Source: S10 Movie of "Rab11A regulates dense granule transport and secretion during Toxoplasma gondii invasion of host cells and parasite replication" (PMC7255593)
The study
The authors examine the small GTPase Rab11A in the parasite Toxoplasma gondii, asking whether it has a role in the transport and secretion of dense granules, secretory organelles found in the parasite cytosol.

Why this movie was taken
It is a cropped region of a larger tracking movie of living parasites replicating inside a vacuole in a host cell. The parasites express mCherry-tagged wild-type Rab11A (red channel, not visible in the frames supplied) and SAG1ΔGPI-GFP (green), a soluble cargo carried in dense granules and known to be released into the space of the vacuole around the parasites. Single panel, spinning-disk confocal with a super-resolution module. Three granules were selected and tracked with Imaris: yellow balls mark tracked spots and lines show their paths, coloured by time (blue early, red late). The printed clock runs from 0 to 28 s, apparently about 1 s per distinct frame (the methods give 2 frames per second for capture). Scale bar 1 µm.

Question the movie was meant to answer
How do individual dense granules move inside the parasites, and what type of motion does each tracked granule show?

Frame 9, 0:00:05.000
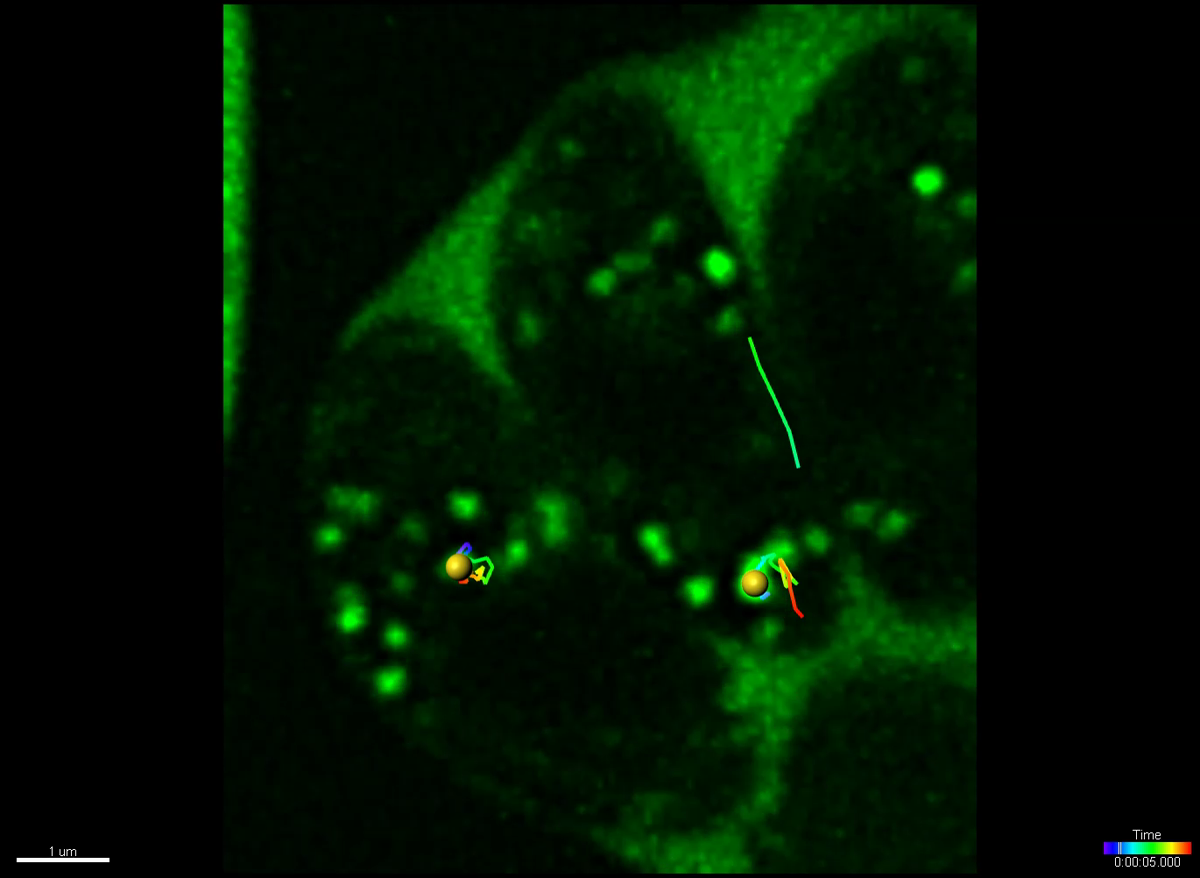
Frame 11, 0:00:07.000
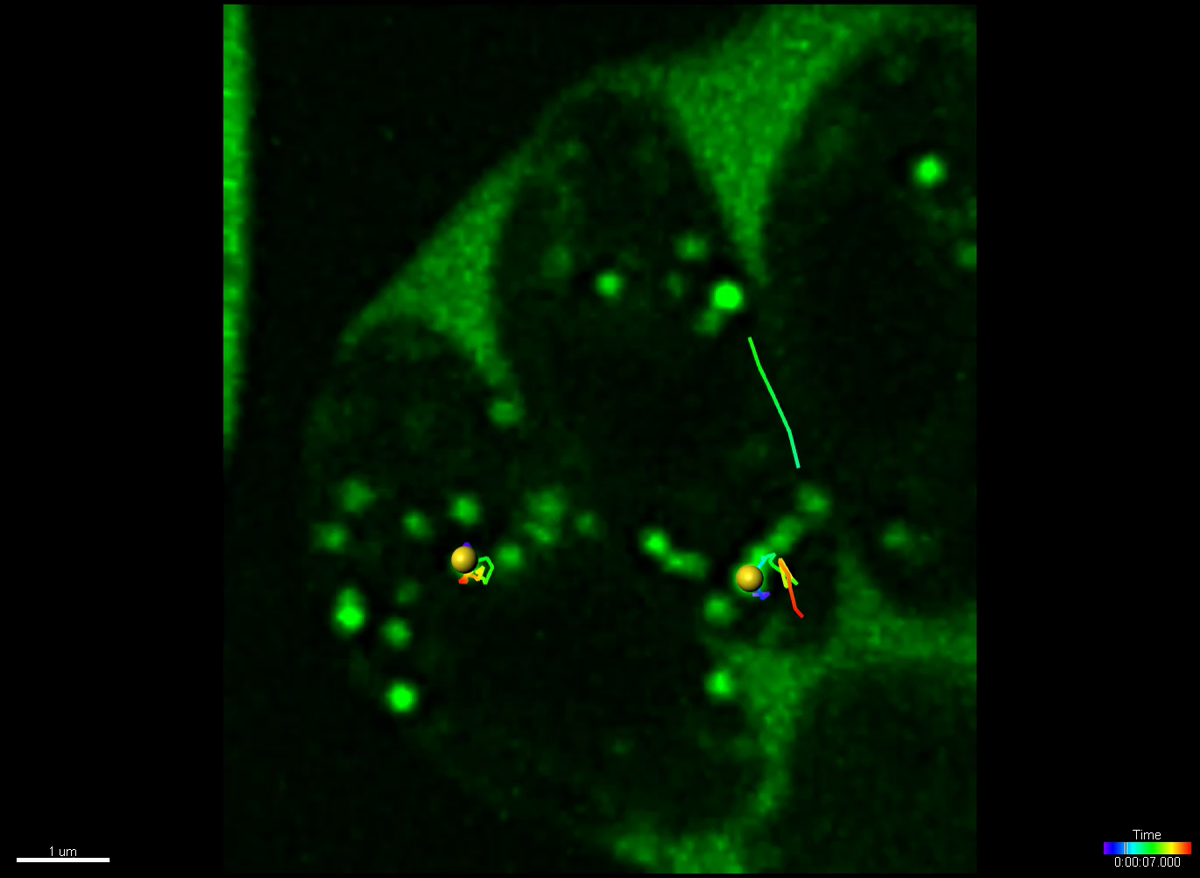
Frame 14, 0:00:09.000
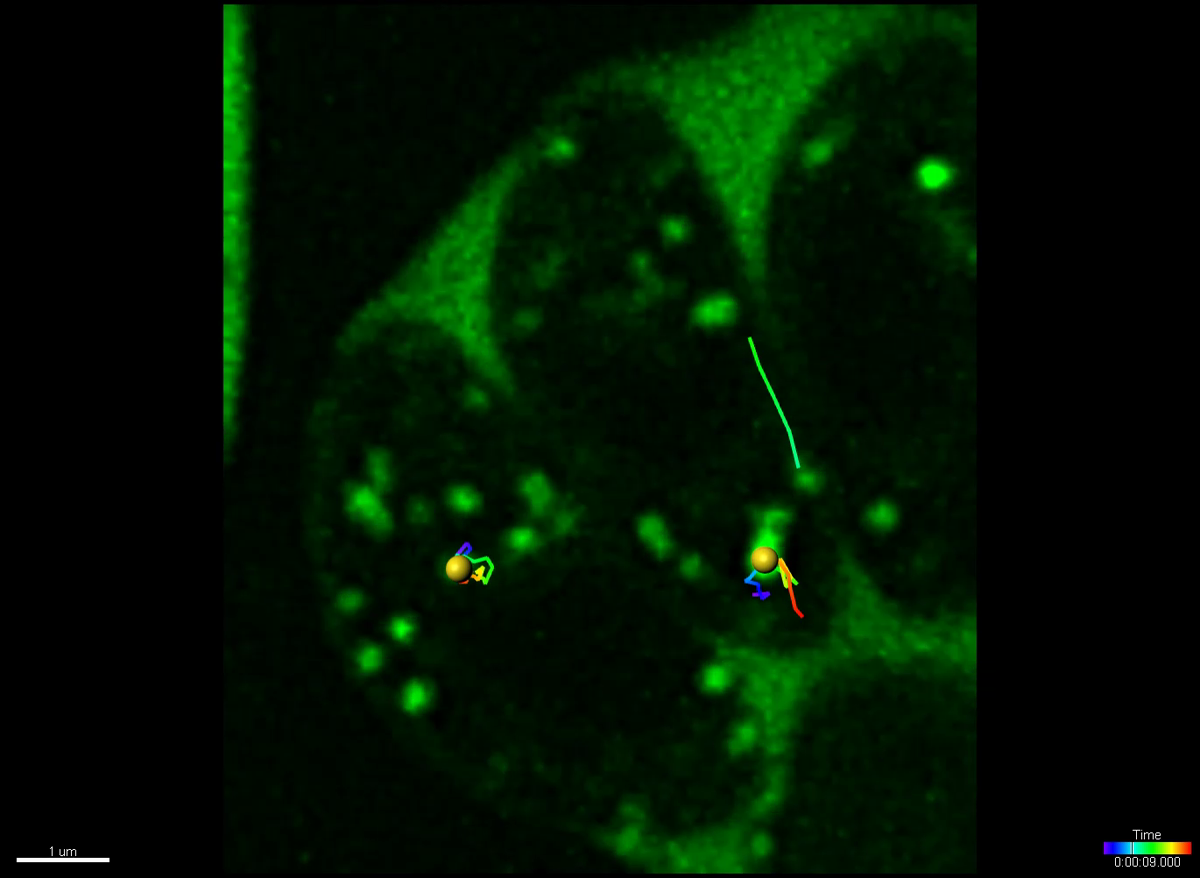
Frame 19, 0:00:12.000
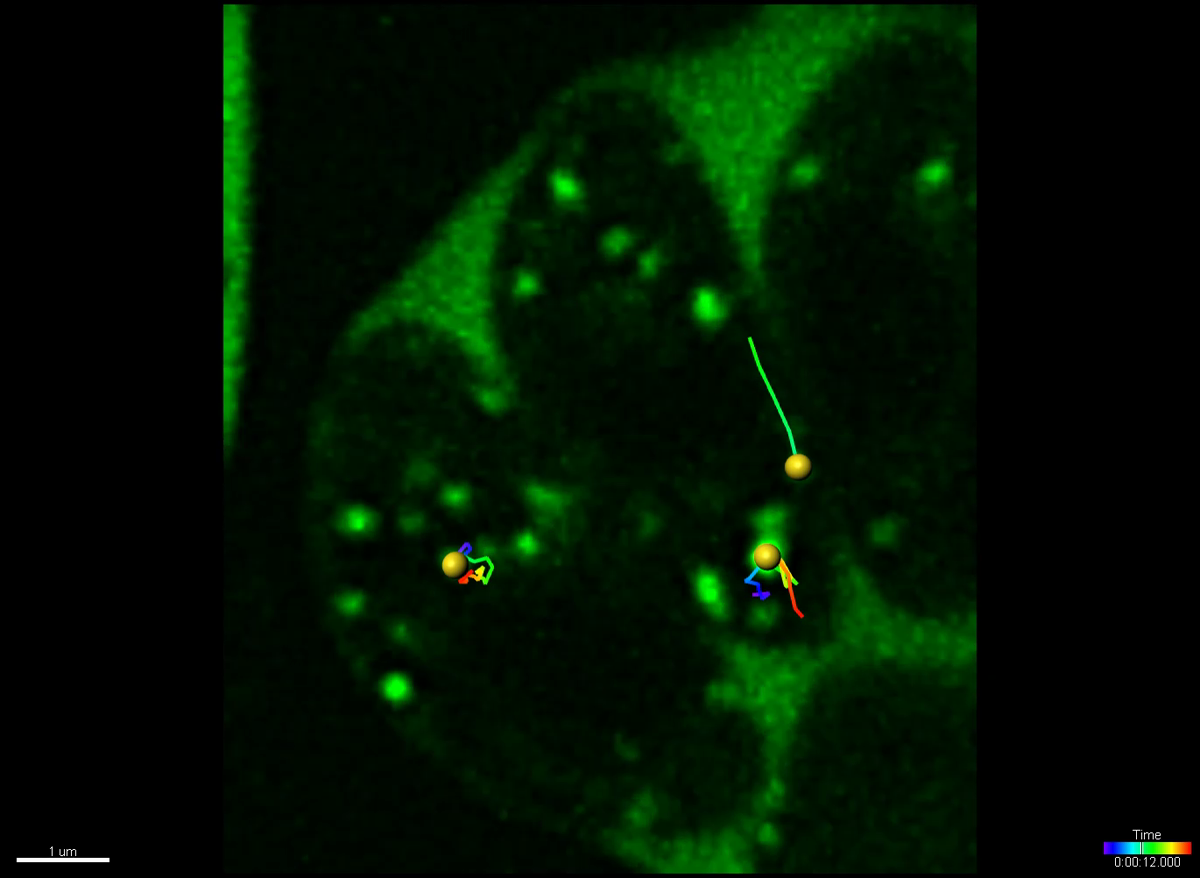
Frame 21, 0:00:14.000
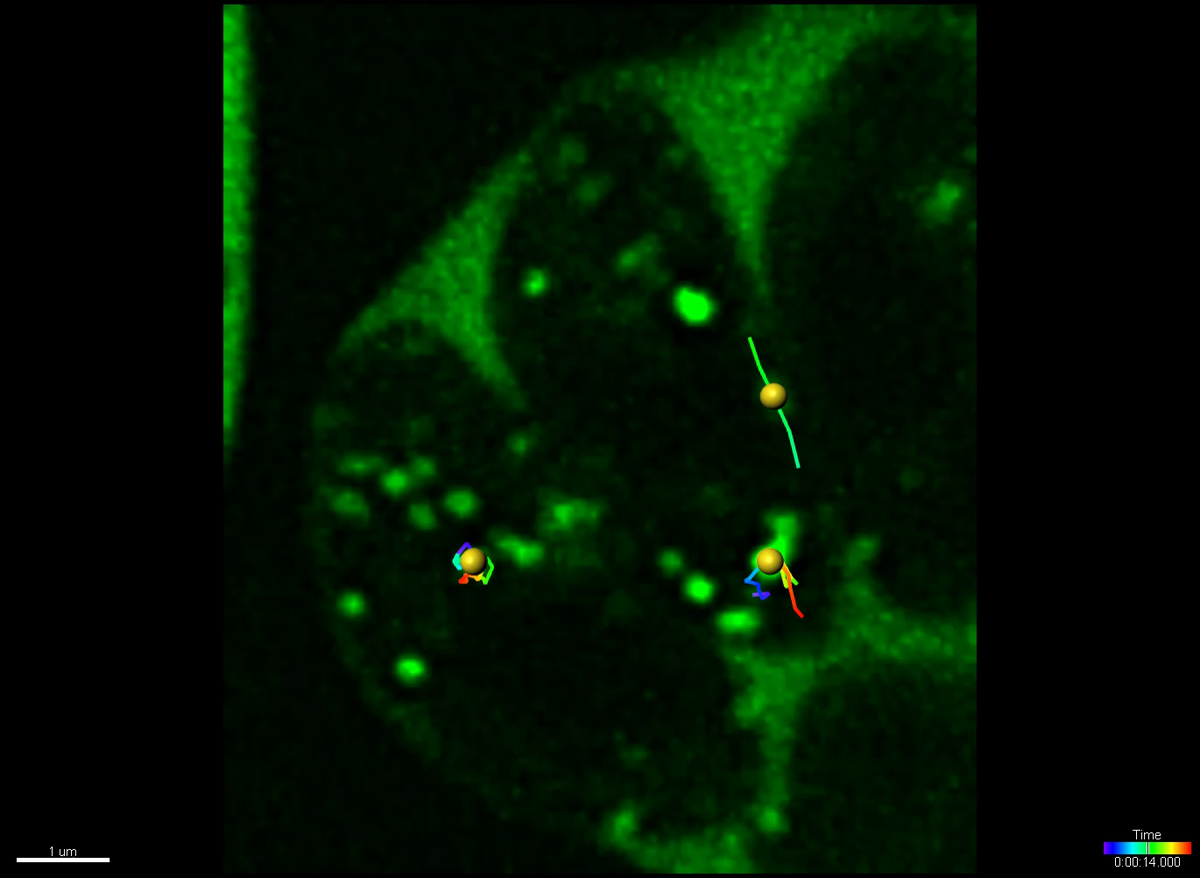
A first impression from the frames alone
A lasting hazy cargo patch, with a bright compact granule at its site at the end. Seen: a blurred SAG1ΔGPI-GFP patch, roughly 0.5-0.8 µm across, recurs in almost the same place (clear at 5-7, 12-15, 20-21 and 24-26 s) while nearby granules come and go. At 28 s a compact bright granule occupies that site. The earlier notes treat cargo here only as granules. Established: this secreted cargo passes through the Golgi before dense granules form, and the Golgi lies beside the nucleus. Inference: the haze may be Golgi or post-Golgi cargo, and the last frame may catch a granule condensing or leaving. The simpler reading is an out-of-focus granule group with one granule coming into focus.

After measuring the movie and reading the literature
Steady cargo haze near the parasite nucleus
A faint, stationary pool of secreted green cargo sits beside the nucleus on top of a red Rab11A patch in one parasite, probably the Golgi exit region, and the bright granule seen there at the end most likely travelled in from outside rather than forming on the spot.

Three limits come first. No Golgi marker, nuclear dye or z-stack exists for this recording; all usable movies show one vacuole; and the strict test of overlap with Rab11A passed in 1 of 2 parasites. The organelle's identity is therefore inferred.

The observation itself holds. Beside the dark oval that I take to be the nucleus of the left parasite, a hazy crescent stays lit through all 29 distinct images. Its smoothed signal never falls below 45, against a median minimum of 14.7 in the same cytosol. When no granule covers it, it is 0.5-0.9 µm wide; isolated granules are about 0.25 µm. Parked granules can be equally persistent, so size matters as much as persistence.

S8 supplies the missing Rab11A channel, frame for frame, over most of the patch. The brightest Rab11A is centred within about 0.06 µm of it, and the maps correlate at 0.77. Early red against late green gives 0.74, reached by none of 225 shifts, although that null is broad; the upper parasite gives only 0.13-0.18. Red bleaches while green stays, so this is not bleed-through. In S9 the brightest persistent interior site lies beside the nucleus in 6 of 8 parasites, strongly in 4; two parasites lack it. The paper's fixed images place such Rab11A on the SORTLR-positive TGN. I read the haze as cargo at or just beyond the Golgi, at 0.75.

The reader's idea that the last frame shows a granule condensing is mostly refuted. The granule steps in from above in frames 37-41. S9 continues past the last frame: the spot moves across the site and to its right, along the authors' own track. Bright granules also lay there in the first frames. Two measurements go the other way. The granule brightens more than overlap with haze predicts, and the site is dimmer afterwards. Focus, a second granule, bleaching or overlay masking could explain both, and wider-region signal changes little.

The paper's passages report Rab11A at the Golgi and treat this cargo as a granule marker; Fig 2D shows the mixture without comment. The same cargo is known to pile up in the early secretory pathway when traffic is blocked (PMC3795686). A visible pool in untreated live parasites is expected biology, and that is all that is new. Its cause, and whether it occurs in other vacuoles, are untested.

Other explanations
1. Trapped or out-of-focus group of ordinary or immature granules (0.18). For: granules cross the site, no z-stack, 2 of 8 parasites lack the pattern, strict overlap 1 of 2. Against: fixed for 28 s and visible in S9, wider than a granule, overlaps a Rab11A structure in this parasite.
2. ER or nuclear-envelope cargo (0.05). For: it hugs the nucleus. Against: one-sided, not a ring.
3. mCherry bleed-through or display artefact (under 0.02). Rejected: red bleaches, green stays.
4. For the last granule only: haze condensing into it, or budding (0.1). For: its aperture signal rises 77, 86, 124, 188 x1000 over f37-41, more than granule plus haze; in S9 peak brightness rises from 122 to 244 and the site afterwards (39-51) is dimmer than before (53-59). Against: it is followed in from above in two renderings of the recording and by the authors' track; wider-region signal changes little (424, 426, 411, 459 x1000; about 140-158 in S9). Focus change, a second granule, bleaching and overlay masking could each explain the extra brightness or later dimming.

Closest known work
Nearest: PMC3795686 (clathrin; passages opened). SAG1ΔGPI-dsRed accumulates in the early secretory pathway after clathrin disruption or brefeldin A. Same cargo and route; differs in being a fixed, blocked condition. What is left as new is only a visible pool in untreated live parasites, together with Rab11A in 1 of 2 tested.
PMC7255593 (source; passages and figures opened): same cells; reports Rab11A at the TGN, not the cargo pool.
PMC7880465 (MyoF/actin; passages opened): live SAG1ΔGPI-GFP with Rab6; states that dense granules form from post-Golgi vesicles and found no overlap of Rab6 with dense granules, which gives no support for cargo in the Rab6 compartment. No haze mentioned in passages read.
PMC3963449 (Stx6; passages opened): Golgi and endosome-like compartments; no SAG1ΔGPI pool.
PMC4608785: abstract only. PMC4927281: not in the open collection. PMC2132784: seen only as a reference in a check, not opened; a likely classical precedent from memory.

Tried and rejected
Condensation at 28 s as the main reading. Bleed-through. Drift: about 4 px over 90 s in S9, negligible. The first S9 site script gave no output; its rerun had a mask that let in outside background, so its percentiles and half-to-half correlation are dropped and replaced by a per-parasite count. That count reduced my first by-eye claim to 4 strong of 8. The strict overlap test did not pass in the upper parasite. S11 was not usable as a control.

